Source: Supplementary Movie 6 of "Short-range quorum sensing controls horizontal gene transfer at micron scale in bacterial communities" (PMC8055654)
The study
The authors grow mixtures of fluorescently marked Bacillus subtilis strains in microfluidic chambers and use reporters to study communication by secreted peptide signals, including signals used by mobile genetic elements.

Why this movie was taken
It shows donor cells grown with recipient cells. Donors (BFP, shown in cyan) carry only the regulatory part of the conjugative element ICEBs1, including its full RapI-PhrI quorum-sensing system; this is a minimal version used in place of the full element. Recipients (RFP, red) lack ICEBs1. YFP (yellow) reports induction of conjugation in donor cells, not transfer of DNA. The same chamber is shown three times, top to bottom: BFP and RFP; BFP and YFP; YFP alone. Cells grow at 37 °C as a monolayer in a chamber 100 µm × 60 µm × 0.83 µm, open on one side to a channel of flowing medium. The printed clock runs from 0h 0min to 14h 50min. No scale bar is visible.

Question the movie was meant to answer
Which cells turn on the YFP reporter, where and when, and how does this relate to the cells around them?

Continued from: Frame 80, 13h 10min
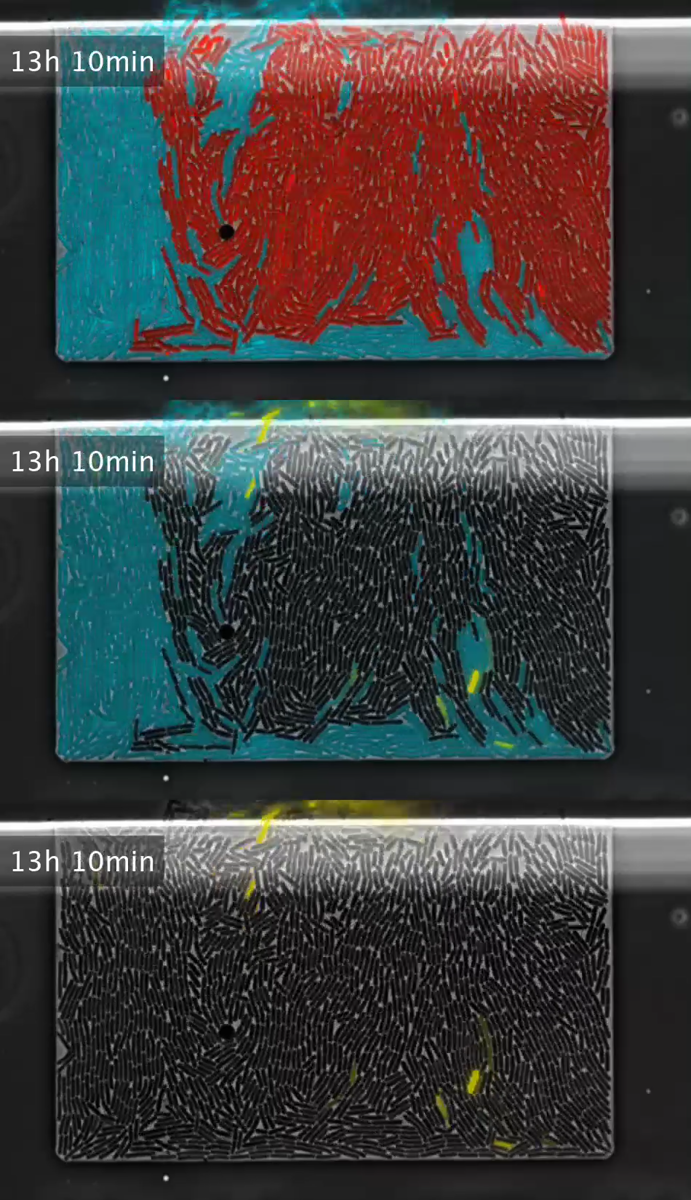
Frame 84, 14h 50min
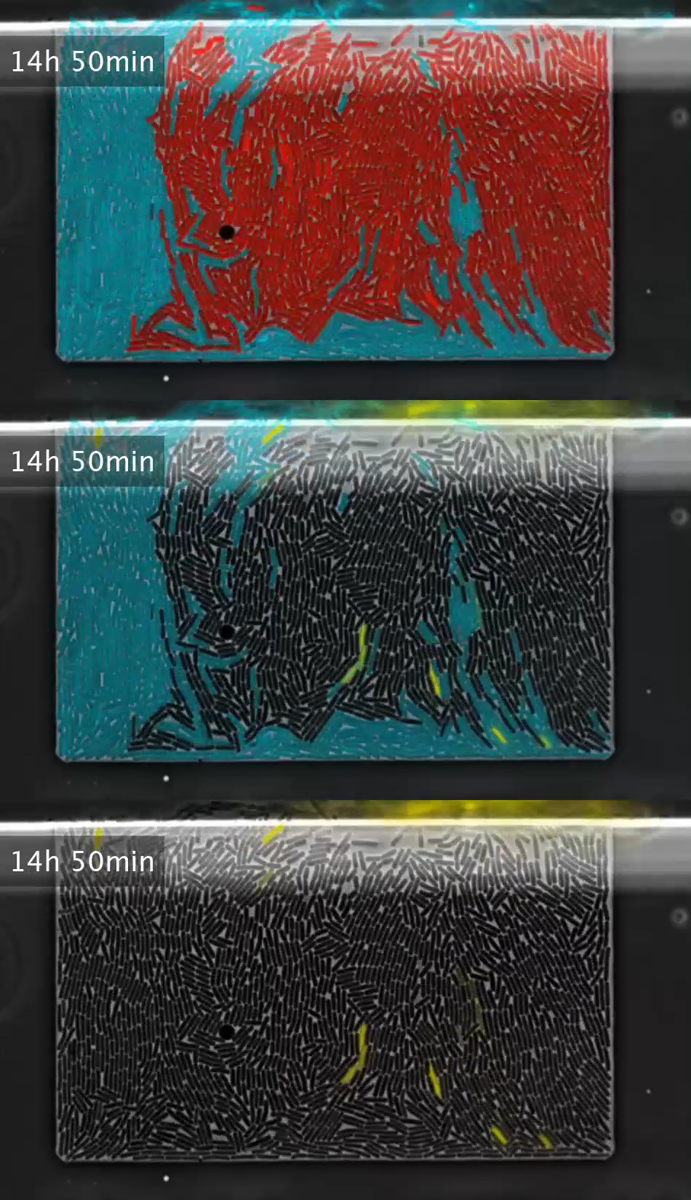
Recruitment continues in thin donor files bordered by recipients. The file penetrating the large recipient block brightens frame by frame from faint to strong while elongating, so YFP synthesis clearly outpaces dilution, probably because few siblings supply PhrI and RapI is free. A donor alongside it stays dark in nearly the same surroundings, which favours a probabilistic or lineage-biased switch over a strict neighbour rule. Another donor brightens near the back wall, and a second, dimmer one appears behind the bright cell leaving the pinched wedge. The donor bulk stays dark, although one bright cell near the opening lies within the solid donor block, against the general pattern.

The strongly induced donor beneath the small donor clump stays short and broad, then vanishes in one frame, its BFP included, leaving an empty gap between its neighbours. It lies about 40 µm from the opening, so lysis is far likelier than export, as for the abrupt losses at the back wall earlier. Whether induction caused it, or DNA damage caused both, is unknown.

The hour error makes this interval about 40 min.

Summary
Donors combine an activator, RapI, with secreted PhrI, which inhibits RapI after import. From other work, RapI helps relieve ImmR repression, so YFP should rise where donor-made peptide is scarce. DNA damage also triggers ImmR cleavage, independently of RapI (PMC4595007). Growth continually rearranges the neighbourhoods being sensed and exports cells through the opening.

From 0h 0min, YFP was concentrated in thin donor files within the recipient-rich pocket, while the solid donor block stayed mostly off. By 5h 0min, donors lining the pocket's recipient clumps had brightened while elongating, so synthesis outpaced dilution. Back-wall donors, long dark among recipients, began responding at about 8h 20min and joined more clearly by 11h 50min. Meanwhile the pocket's induced groups were mostly flushed out still bright. By 14h 50min, recipients had overrun the pocket and scattered donors were on inside the large recipient block and near the back wall.

Frames are 10 min apart and printed hours read one too high at minutes 30 to 50, so the movie ends at 13h 50min. YFP brightness sometimes steps in all cells together, about twofold between 11h 20min and the next frame, so single-frame gains need caution.

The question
The YFP-positive cells are a subset of donors, mainly thin files, edges and small groups among recipients. Away from the opening, 94% of YFP-positive donor area lies within 3 µm of a recipient, against 40% of all donor area, and beyond 5 µm under 0.1% is on. The frames at 0h 0min, 5h 0min and 8h 20min show this best, and those at 11h 50min and 14h 50min show the pattern re-forming.

The answer is clear for where and partial for when and why. Recipient contact is not sufficient: only about 13% of donor area within 1 µm of recipients is on, and isolated streaks can stay dark for hours. In companion Movie 5, cells that receive but do not make PhrI are almost all on, except for a band mostly 2 to 4 µm wide beside the producers. That supports short-range inhibition. Donors here supply their own PhrI too, which may be why even isolated ones respond slowly and patchily. Reporter lag, export and stable YFP blur the timing, and peptide itself is not measured.

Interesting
First, eight YFP-positive donors vanished within one frame far from the opening, some leaving specks or an empty gap. Five lay among siblings, the deepest more than 15 µm from recipients. These were probably lysing. DNA damage could explain both events, since it activates ICEBs1 and, in lab strains, prophages that lyse the cell (PMC11841131). Confidence in lysis is moderate, in cause low. A death dye, an SOS reporter, counts of uninduced losses, and RapI-null and prophage-free strains would test it.

Second, induced donors often stayed bright through growth, even in small sibling clusters, and apparent daughters were both on. This could reflect memory or simply a shared neighbourhood. Confidence in persistence is moderate, in memory low. Pulsing PhrI through the channel while tracking lineages with an unstable YFP would separate these.

Third, recipients spread from a thin layer near the back wall at 5h 0min across much of the chamber, from about 53% of cell area to 69% by the end. Yet donors regained the wall itself: recipients fell from about half to a fifth of its innermost 3 µm. If cells nearest the wall push the others out, as seems likely, donors should advance next. Confidence in the spread is high, in its cause moderate. A longer movie, growth rates and swapped starting positions would test geometry against a donor growth cost.

